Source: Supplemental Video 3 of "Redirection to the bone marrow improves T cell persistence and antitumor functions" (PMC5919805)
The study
The authors use a retrovirus to make mouse CD8+ T cells overexpress the chemokine receptor CXCR4, transfer them into mice, and test how this affects where the cells go and how they behave. Control T cells carry a vector with the GFP reporter only.

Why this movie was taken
It is one of four time-lapse movies comparing the two kinds of T cell in living bone marrow, and shows the control cells (GFP only). Intravital confocal imaging of the calvarium (skull) marrow of a non-irradiated Rag1-knockout mouse, 8 weeks after T cell injection. Green: GFP, transduced T cells. Red: anti-CXCL12-PE antibody, injected intravenously, marking CXCL12+ cells associated with the vasculature. Blue: Cy5-dextran, injected intravenously, marking blood vessels. The grey signal is not explained in the caption. Single panel; 30 min in total, 60 frames, so about 30 s per frame if evenly spaced. No clock or scale bar is visible.

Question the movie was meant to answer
How do control T cells move, or not move, within the bone marrow, and how do they behave relative to vessels and CXCL12+ cells?

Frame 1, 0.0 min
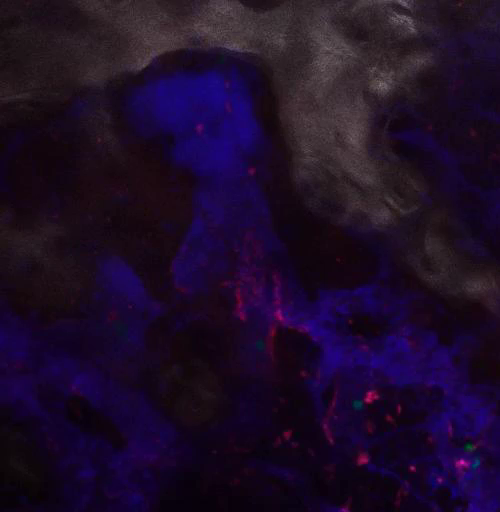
The system is living skull marrow, where a small population of transferred CD8+ T cells shares space with wide, thin-walled vessels and the stroma around them. Bone, probably the unexplained textured signal, encloses the marrow cavity; dextran fills broad, branching channels that look like sinusoids, leaving unlabelled islands of tissue between them. In marrow generally, perivascular stromal cells and some endothelial cells make CXCL12, and memory T cells depend on CXCL12 acting through CXCR4 to enter marrow and interact with these cells [PMC7726109]. The Rag1-knockout host has no mature T or B cells of its own, so T cells still here at 8 weeks have persisted without native competitors. These controls carry only GFP, so they should show the behaviour that normal CXCR4 levels support.

At the start the T cells are sparse: about six GFP+ bodies, mostly in the vessel-rich marrow away from bone. One lies beside a cluster of anti-CXCL12 label, a pair sits near another bright CXCL12+ spot, and one is close to a strand of label along a vessel edge. Two are much fainter: one in the vessel-rich marrow beyond a rounded island, and one, drawn out lengthwise, in the narrow dextran-poor rim between bone and the large vessel. The strands fit perivascular or endothelial cells, though some compact spots could be antibody taken up by phagocytes. Several T cells overlap or border dextran, but a single optical view cannot say whether they are inside vessels or against them. Motility cannot yet be judged.

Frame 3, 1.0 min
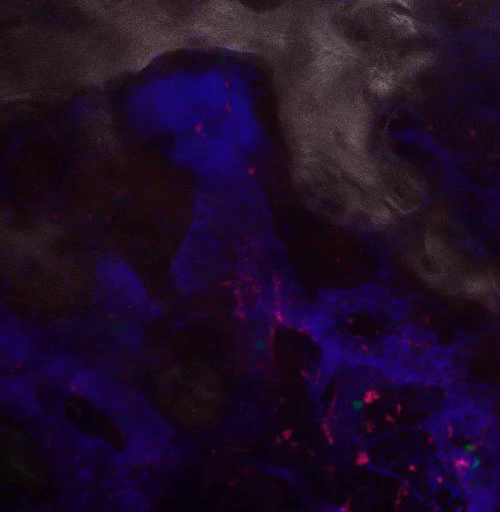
The T cells hold their places over this first minute. The cell beside the CXCL12+ cluster, the one near the labelled vessel edge and the close pair all stay within about a cell width of where they began and keep the same labelled neighbours. Blood flow would carry a free cell out of view between frames, so these cells are not circulating freely; they are either outside the vessels or attached to the wall. T cells migrating actively in lymph nodes often cover about a cell length or more in a minute, so these look slow or paused, though a minute is too short to call them arrested. Adhesion, perhaps through integrins and helped by normal CXCR4 signalling, could hold them, but nothing here tests that.

The faintest T cell, in the marrow away from the CXCL12-rich area, dims in place. Vessel and CXCL12 label also change slightly nearby, so a small focus shift is likelier than the cell leaving.

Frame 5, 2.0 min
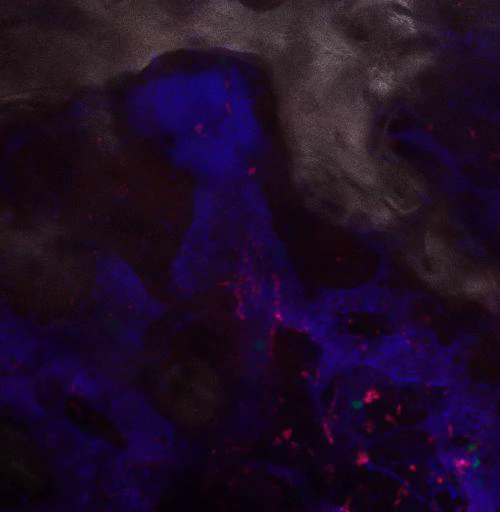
The T cells remain anchored, and by two minutes this looks less like a brief pause and more like slow, confined behaviour. The cell beside the CXCL12+ cluster keeps the same spacing from it, and the cell by the labelled vessel edge has not moved along that edge. CXCR4 signalling can support adhesion as well as attraction, so these cells may be held by contacts with stroma or endothelium, but staying near CXCL12+ cells does not show that CXCL12 is holding them.

The close pair differs slightly. Its lower cell stays against the bright CXCL12+ spot, while the upper cell shifts by a fraction of its width and grows dimmer and less compact, although the spot beside them stays put. It may be changing shape or tilting partly out of the optical plane, as a T cell probing its surroundings would, but the shift is too small to call migration.

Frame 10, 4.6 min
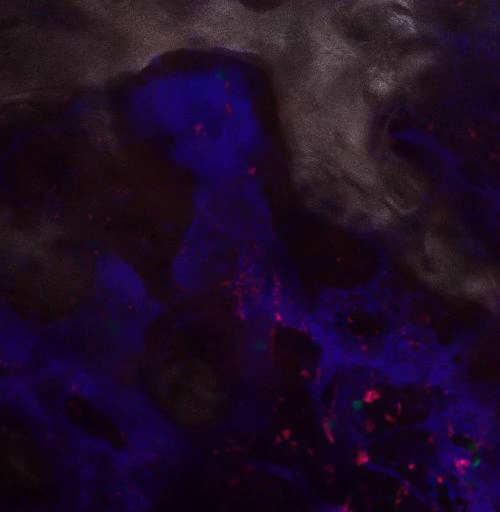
Most T cells remain held in place, but the population is not uniformly still. The cell beside the CXCL12+ cluster, the close pair and the faint cell near the labelled vessel edge keep their neighbours for another two and a half minutes. The upper cell of the pair goes on dimming to roughly half without travelling, so its earlier shift was probably a change of shape or depth.

By contrast, the faint drawn-out T cell in the rim between bone and the large vessel starts to crawl. It rests there until about 2.5 min, then advances about one and a half cell widths away from bone to the edge of the dextran-filled lumen by 4.6 min. The rim holds little dextran, so the cell probably began outside the bloodstream and is moving along or across the vessel border. That is far slower than blood flow, and a single optical view cannot separate crossing the wall from passing over it.

A weak GFP+ signal also appears beside a rod-like CXCL12+ strand in the latest frame. It may be a T cell arriving from the blood or from another depth; one faint appearance cannot show its route or whether CXCL12 attracted it.

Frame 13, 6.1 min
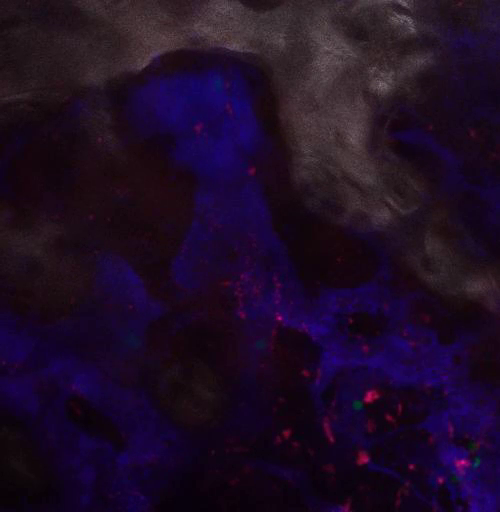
The marrow T cells now separate more clearly into held and slowly travelling cells. The cell beside the CXCL12+ cluster, the close pair and the faint cell near the labelled vessel edge still keep their neighbours, which fits sustained adhesion or confinement at normal CXCR4 levels.

The cell that left the bone-side rim continues in the same direction by a little over one cell width and now lies well within the dextran-filled outline. That repeated direction makes crawling likelier than focus drift, since nearby CXCL12+ landmarks stay put. It may have entered the vessel or may be crawling over its wall; the view cannot decide. A second dim cell, in the vessel-rich marrow on the far side of the rounded unlabelled island, stays near its place until about 4.6 min and then moves some three held-cell widths toward the island in a minute and a half. Both are too slow to be carried by blood.

The weak GFP+ signal beside the rod-like CXCL12+ strand is gone, so my earlier possible arrival was not a lasting stop there; a brief passage or a depth change remains possible. Another weak signal now lies just beyond the CXCL12+ spot by the pair, again of unknown route.

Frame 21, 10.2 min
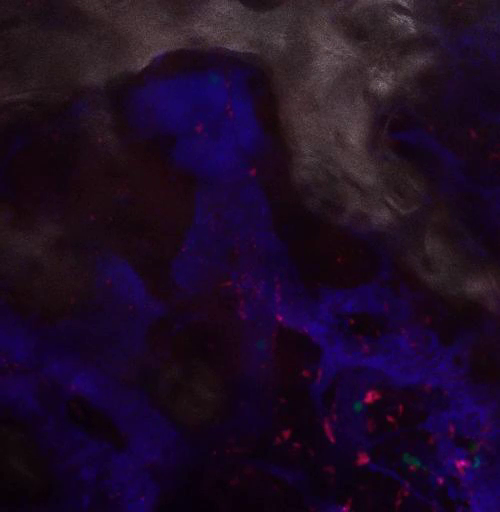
One control T cell is now clearly migrating through the marrow while its neighbours stay held. The weak GFP+ signal beyond the CXCL12+ spot by the pair probably was this cell. It brightens, then crosses about four to five cell widths away from the pair, mostly after 8 min, and stretches along its path to about twice the length of the held cells. That shape and stepwise progress fit amoeboid crawling, probably actin-driven, and are far too slow for blood flow. It now lies beside a small CXCL12+ spot, but nothing shows that it was drawn there or will stop. Normal CXCR4 levels therefore permit fast movement in this CXCL12-rich region.

The cell beside the CXCL12+ cluster, the pair and the faint cell by the labelled vessel edge keep their neighbours, so holding is cell by cell rather than imposed by the region.

The cell that came from the bone-side rim stops travelling. It steps back toward bone by less than a cell width, rounds up by about 7.6 min and then stays at the bone-facing end of the vessel. A crawling control cell can thus become a compact, held one within minutes, though it dims and brightens with depth too little to say on which side of the wall it has settled. The dim cell beyond the rounded island moves nearer the island until about 8 min, then fades, perhaps out of the optical plane.

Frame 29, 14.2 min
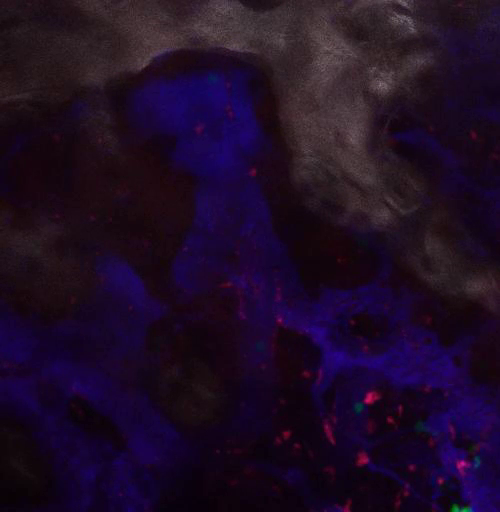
The migrating T cell leaves the small CXCL12+ spot almost at once, so that contact was a brief passage rather than a stop. It changes shape repeatedly, from branched to tailed to drawn out, as it turns through the tissue between vessels and ends roughly four cell widths away, with nearly all of that covered by 12.7 min. It then slows at the border of a dextran-filled vessel, becoming faint and ragged. The turns and remodelling fit amoeboid search, with actin-driven protrusions testing routes and the rear following. At the vessel it may be probing the wall, squeezing along it or leaving the focal plane; entry into blood is not shown.

A bright GFP+ T cell also appears at the field edge from about 12.2 min. It spreads along the edge and by 14.2 min shows two lobes, so it is remodelling and beginning to shift rather than resting; most of its body probably lies out of view.

A dim GFP+ cell is visible again at the border of the rounded island from about 11.2 min and moves along it by roughly two cell widths before fading, possibly the same cell that faded there earlier. The cell beside the CXCL12+ cluster, the pair and the faint cells in the large-vessel region keep their places, so held and roaming control cells still coexist within the same marrow.

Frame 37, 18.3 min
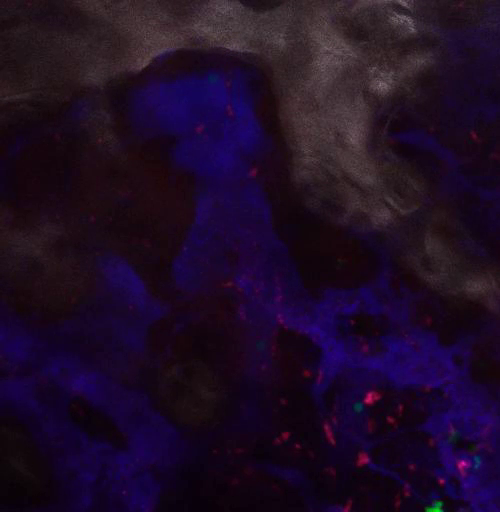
The migrating T cell does not settle at the vessel: it crosses the dextran-filled region and heads back toward the held pair that it passed earlier. It stretches out at 14.7 min, turns faint over the vessel and advances about four cell widths, but not evenly. From about 16.8 min it slows beside a rod-like CXCL12+ strand near the pair, becoming compact there by 18.3 min. Returning rather than washing away argues against entry into flowing blood. It probably crawls over, under or along the thin wall, and the reversal fits local search rather than a steady pull toward one CXCL12 source; adhesion at the strand could explain the slowing, but is not shown.

Another faint GFP+ cell is clear by 15.3 min in the unlabelled pocket beside bone. It pauses, then from 17.3 min moves about two cell widths to a small CXCL12+ spot, where it is fading by 18.3 min, so roaming is not confined to the vessel-rich area.

The bright T cell at the field edge dims but never vanishes. Its lobes straddle about three cell widths of the edge near 16.3 min, and then the leading one brightens as the trailing one fades, as if one large cell were crawling along just outside the view.

The cell by the CXCL12+ cluster, the pair and both large-vessel cells remain held.

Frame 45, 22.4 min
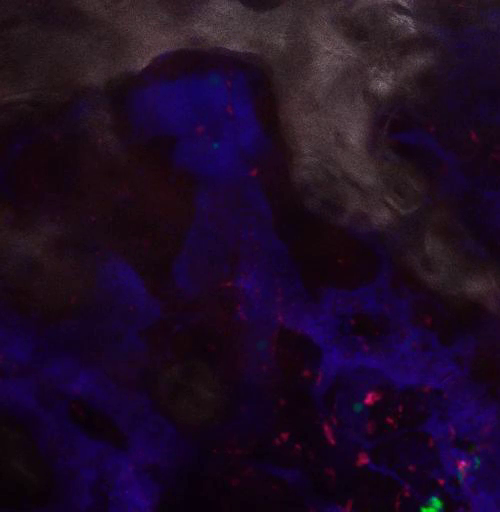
The roaming T cell returns to the pair's niche, pauses there, and then passes through. It elongates from 18.8 min and covers between two and three cell widths to press against the bright CXCL12+ spot by 20.3 min, between the two held cells. It stays for about a minute, then between 21.4 and 22.4 min it slips over or under the spot and emerges on its far side. The dimming at 21.9 min is this passage and not a settled stop. So a mobile control cell contacts strongly labelled CXCL12+ tissue that holds its neighbours and still moves on; adhesion, perhaps aided by CXCR4, or tight space could explain the pause.

The cell in the pocket beside bone fades out at its CXCL12+ spot by 18.8 min, probably leaving the focal plane.

Another small GFP+ body, only about two thirds as wide as the held cells, becomes visible near the CXCL12+ spot on the large vessel's edge, faintly at 20.8 min. If this is one cell, it crosses the dextran-filled region toward bone, covering about four held-cell widths by 22.4 min, more than half of it in the first half minute. That is fast for a T cell but far too slow for free flow. It may roll or be pushed slowly at first and then crawl on the vessel wall, inside or outside.

The field-edge T cell reshapes with little net travel, while the pair, the cell by the CXCL12+ cluster and the established large-vessel cells remain held.

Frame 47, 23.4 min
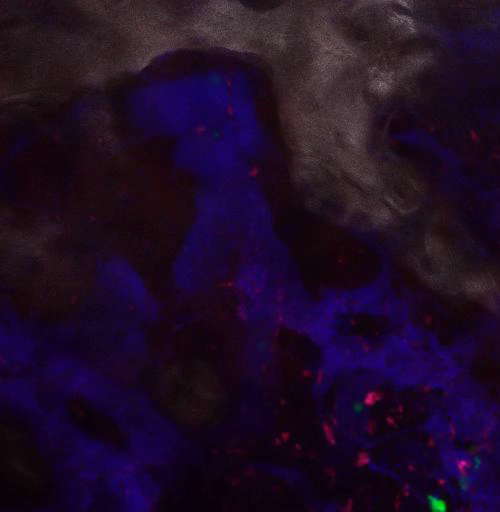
The small GFP+ T cell in the large vessel region keeps heading toward bone but slows, which is how a crawling cell behaves rather than one carried by blood. It advances roughly one to one and a half cell widths, mostly by 22.9 min, then barely moves and dims by 23.4 min, not far from a small CXCL12+ spot. Its stop-and-go pace supports adhesion-dependent crawling on the vessel wall, on either face. The dimming may mean it is following the curved wall out of the optical plane, and a slowdown this brief does not show a response to CXCL12.

The field-edge T cell draws in from a broad, lobed shape to a narrower one while shifting less than its own width, so it is probably remodelling its actin cortex and probing its surroundings without migrating.

The returned roamer clears the bright CXCL12+ spot, moves about one cell width farther to the side away from the upper held cell, and becomes a compact body there by 22.9 min. The pair, the cell by the CXCL12+ cluster and the two established large-vessel cells remain held.

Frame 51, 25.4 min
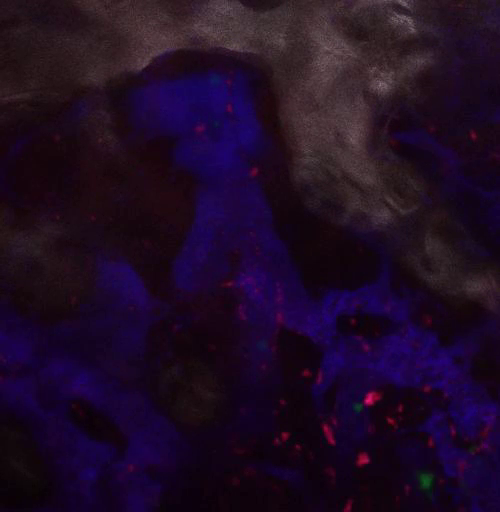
The bright T cell at the field edge switches from probing in place to migrating. It draws out along its path around 24.4 min and moves inward about one and a half cell widths at a fairly even pace, entering a gap between CXCL12+ spots. Polarised crawling, probably actin-driven, fits; a nearby chemokine source is not needed to explain it.

Its dimming at 25.4 min is probably a local shift in depth: the lower cell of the pair, the roamer and the bright CXCL12+ spot beside them almost vanish in the same step, while the pair's dim upper cell and the more distant CXCL12+ cluster keep their signal. The cells cannot be said to have left.

Before that, the returned roamer lingers on the spot's far side, then lengthens toward the field edge from 24.4 min with little net travel. It is probably extending a new front.

The small T cell in the large vessel region resumes crawling toward bone, gaining about a cell width by 24.4 min before stalling again. Its earlier pause was therefore not an arrest. The cell by the CXCL12+ cluster and the two established large-vessel cells remain held.

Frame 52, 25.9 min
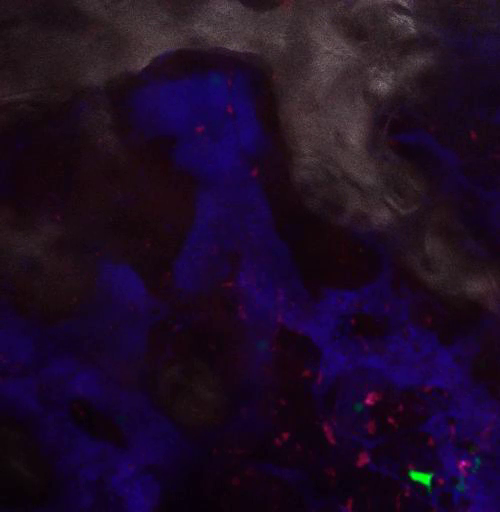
The pair is still anchored in its CXCL12+ niche. The lower cell and the bright CXCL12+ spot return in the same arrangement beside the upper cell, confirming that their loss at 25.4 min was a depth shift and not departure. The roamer also reappears on the spot's far side, now short and broad-fronted instead of drawn out. It has stayed within about a cell width since 22.9 min, so a control cell can switch from crawling to a stop of several minutes here while still changing shape.

The bright T cell that came in from the field edge changes shape more than it travels. It broadens from a compact body into a wedge, its front reaching about one cell width farther to the edge of a small CXCL12+ spot while its rear barely moves. Such extension ahead of the rear probably reflects actin-driven protrusion, but the contact is too new to call adhesion, and refocusing accounts for much of the brightening.

The small crawling cell in the large vessel is no longer distinct, probably out of plane. The cell by the CXCL12+ cluster and the two established large-vessel cells remain held.

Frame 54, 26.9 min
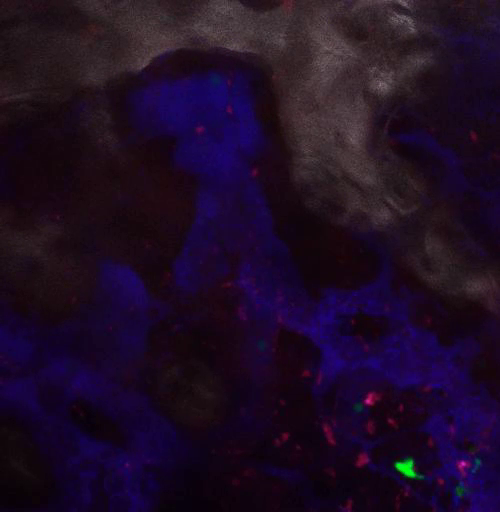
The bright T cell that came in from the field edge is crawling again, now with a clear front and rear. At 25.9 min it was mostly extending; by 26.9 min its whole body has moved about one cell width farther from the pair, at a fairly even pace. Its leading side spreads into lobes while a thin tail trails behind. This fits amoeboid migration, probably with actin pushing the front and myosin contraction drawing in the rear. The cell moves over or past the small CXCL12+ spot its front had reached, so that contact did not become a stop.

Beyond the bright CXCL12+ spot, the returned roamer brightens, puts out lobes and draws them in, and shifts by about half its width away from the spot, so it is reshaping in place. Both cells of the pair, the cell by the CXCL12+ cluster and the two established large-vessel cells remain held.

A faint GFP+ signal appears at the large vessel's edge only at 26.4 min. It could be a cell passing in blood or briefly in focus, but one sighting cannot tell.

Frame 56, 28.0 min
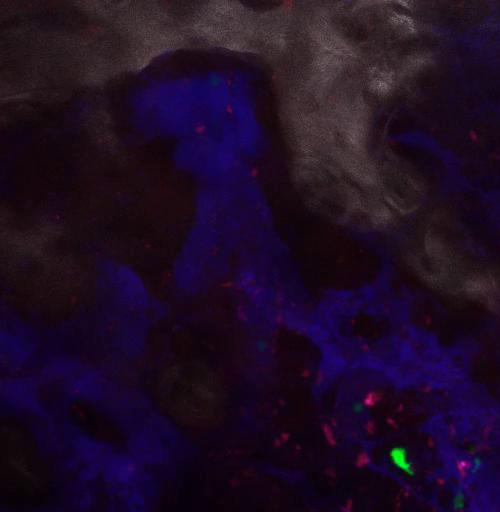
The bright roaming T cell is steering: its forked front resolves into a single leading edge as it turns deeper into the unlabelled pocket between CXCL12+ spots. By 27.5 min it carries two blunt lobes side by side, with a short tail behind; by 28.0 min only the lobe farther from the pair remains, now a broad front, and the rear tapers behind it. Competing actin-driven protrusions, one winning while the other is withdrawn, would explain this and are a known way for amoeboid cells to choose a path. The cell body advances a little under one cell width, so it slows slightly while reorienting. The new front points into tissue without bright CXCL12 label, so local space may guide it as much as chemokine.

The earlier roamer leaves the pair's niche again. It lengthens and moves about one cell width toward the field edge, away from the bright CXCL12+ spot, so its stop of several minutes was not a lasting arrest. Both cells of the pair stay where they were. The cell by the CXCL12+ cluster and the two established large-vessel cells remain held. The brief GFP+ signal at the large vessel's edge has not returned.

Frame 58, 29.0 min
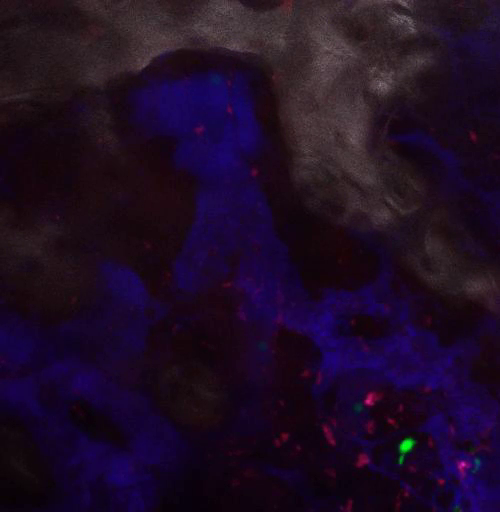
The bright roaming T cell turns again, so the path it chose last time did not commit it. Its single front gives way by 28.5 min to a broad body with lobes toward opposite sides, and the lobe on the pair's side wins. By 29.0 min the cell has advanced about one cell width toward bone, now angled toward the pair's side, as a compact body trailing a thin tail. The trailing tail is probably a uropod, still attached while myosin contraction draws it in. The cell stays within the unlabelled pocket and nears the place where the earlier roamer turned the same way at about 11.7 min. Repeated re-steering there fits local search, perhaps along paths set by the tissue, better than steady pursuit of one CXCL12 source.

The earlier roamer crawls on to the field edge, about one more cell width, until only a trace remains in view. It had stopped beside the bright CXCL12+ spot and has now left it, while both cells of the pair stay in place with undiminished signal. The cell by the CXCL12+ cluster and both established large-vessel cells remain held.

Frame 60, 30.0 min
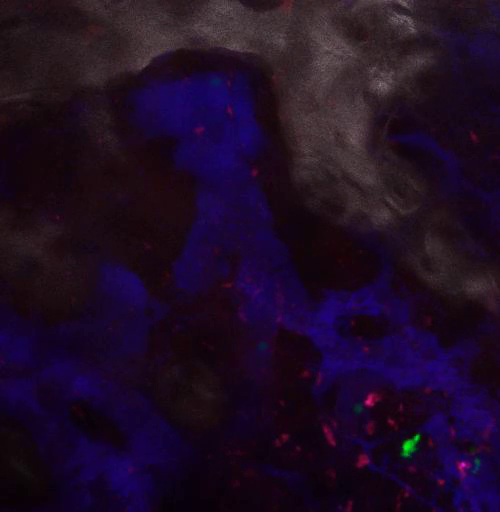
The bright roaming T cell takes in its tail and pushes out a new front while its body barely advances. The tail shortens into a broader, angular body by 29.5 min; by 30.0 min a narrow protrusion points toward bone and the nearby dextran-filled vessel border. The rear, probably drawn in by myosin contraction, moves more than the front, which gains under half a cell width, so this is mostly remodelling between steps. The protrusion may be probing a gap, but it does not show attraction to the vessel or the small CXCL12+ spot nearby.

The earlier roamer's trace at the field edge is gone by 29.5 min, in line with its steady crawl out of view. Both cells of the pair, the cell by the CXCL12+ cluster and both large-vessel cells remain held to the end.

Over 30 min, these controls therefore combine long holding with local, turning crawls, sometimes past CXCL12+ cells without stopping or after only a pause. Whether extra CXCR4 shifts that balance needs the companion movies.

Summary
Skull marrow gives transferred T cells wide dextran-filled vessels, tissue pockets between them and patchy CXCL12+ cells. In marrow generally, memory T cells depend on CXCL12 and CXCR4 for entry and for contact with stromal and endothelial cells [PMC7726109]. The control cells combined holding with crawling. The cell beside the CXCL12+ cluster, the one near the labelled vessel edge and both cells of the pair held from 0.0 to 30.0 min, staying within about half a cell width. A faint cell left the rim between bone and the large vessel after about 2.5 min, moved into the dextran-filled outline by 6.1 min, then rounded up and stayed. One roaming cell left the pair's vicinity after 8 min, turned through a pocket between vessels, came back to the bright CXCL12+ spot by 20.3 min, passed it by 22.4 min, paused beyond it and crawled out of view by 29.5 min. A small GFP+ body crossed the large vessel region from 20.8 to 24.4 min, too slowly for free flow. A bright cell appeared at the field edge at 12.2 min, slid along it, moved in from about 24 min and was still reshaping at 30.0 min.

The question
The movie partly answers it. Control T cells can do both: some hold for 30 min (compare 0.0, 6.1 and 30.0 min at the CXCL12+ cluster and the pair), while others crawl along turning paths (8 to 20 min for the roamer, and 24.4 to 30.0 min for the bright cell). Held cells lie near vessels and often near CXCL12+ cells, but contact does not always arrest a cell. The roamer slowed at a CXCL12+ strand (16.8 to 18.3 min), pressed on the same bright spot that the pair sits beside (20.3 to 21.4 min) and still left; the bright cell passed a small spot at about 26.9 min without stopping. One optical view cannot say whether cells are inside vessels, and a few cells, some intermittently visible, cannot give reliable frequencies. The movie does not test whether CXCR4 causes holding or what overexpression changes.

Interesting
First, shape goes with behaviour, and one cell appears to switch. The held cells at the cluster and vessel edge are nearly round, while the roamer and the bright cell often draw out to twice that length; the bone-side cell was elongated as it moved and rounded when it stopped (4.6 to 8 min). Polarity may be lost on adhesion, or held cells may be in a different memory state. Some dim bodies could also be debris, and the bright cell's greater brightness may be depth or vector expression. Confidence is moderate for the association, low for cause; z-stacks, a viability dye and a constant second label would test it.

Second, the anti-CXCL12 strands along the large vessel lose about 40% of their signal above background by 10 min and more than half by 30 min, breaking into spots, while the compact CXCL12+ spots near the held cells keep theirs. Bleaching alone would not spare those spots. Vessel-lining cells may internalise or shed the antibody, and compact spots may be cells that have already taken it up; antibody might also block local CXCL12. Confidence is high for the difference, low for its cause, since a depth change at the strands is possible. An isotype control, a lysosome marker and a genetic CXCL12 reporter would help.

Third, the bright cell and the earlier roamer used the same unlabelled pocket and turned the same way at nearly the same place, about 16 min apart (compare 10.7 to 12.7 min with 27.5 to 30.0 min). Tissue structure may therefore channel their search. Two cells are few, so confidence is low; longer 3D tracking with a matrix label and a CXCR4 blocker would separate structure from chemokine guidance.

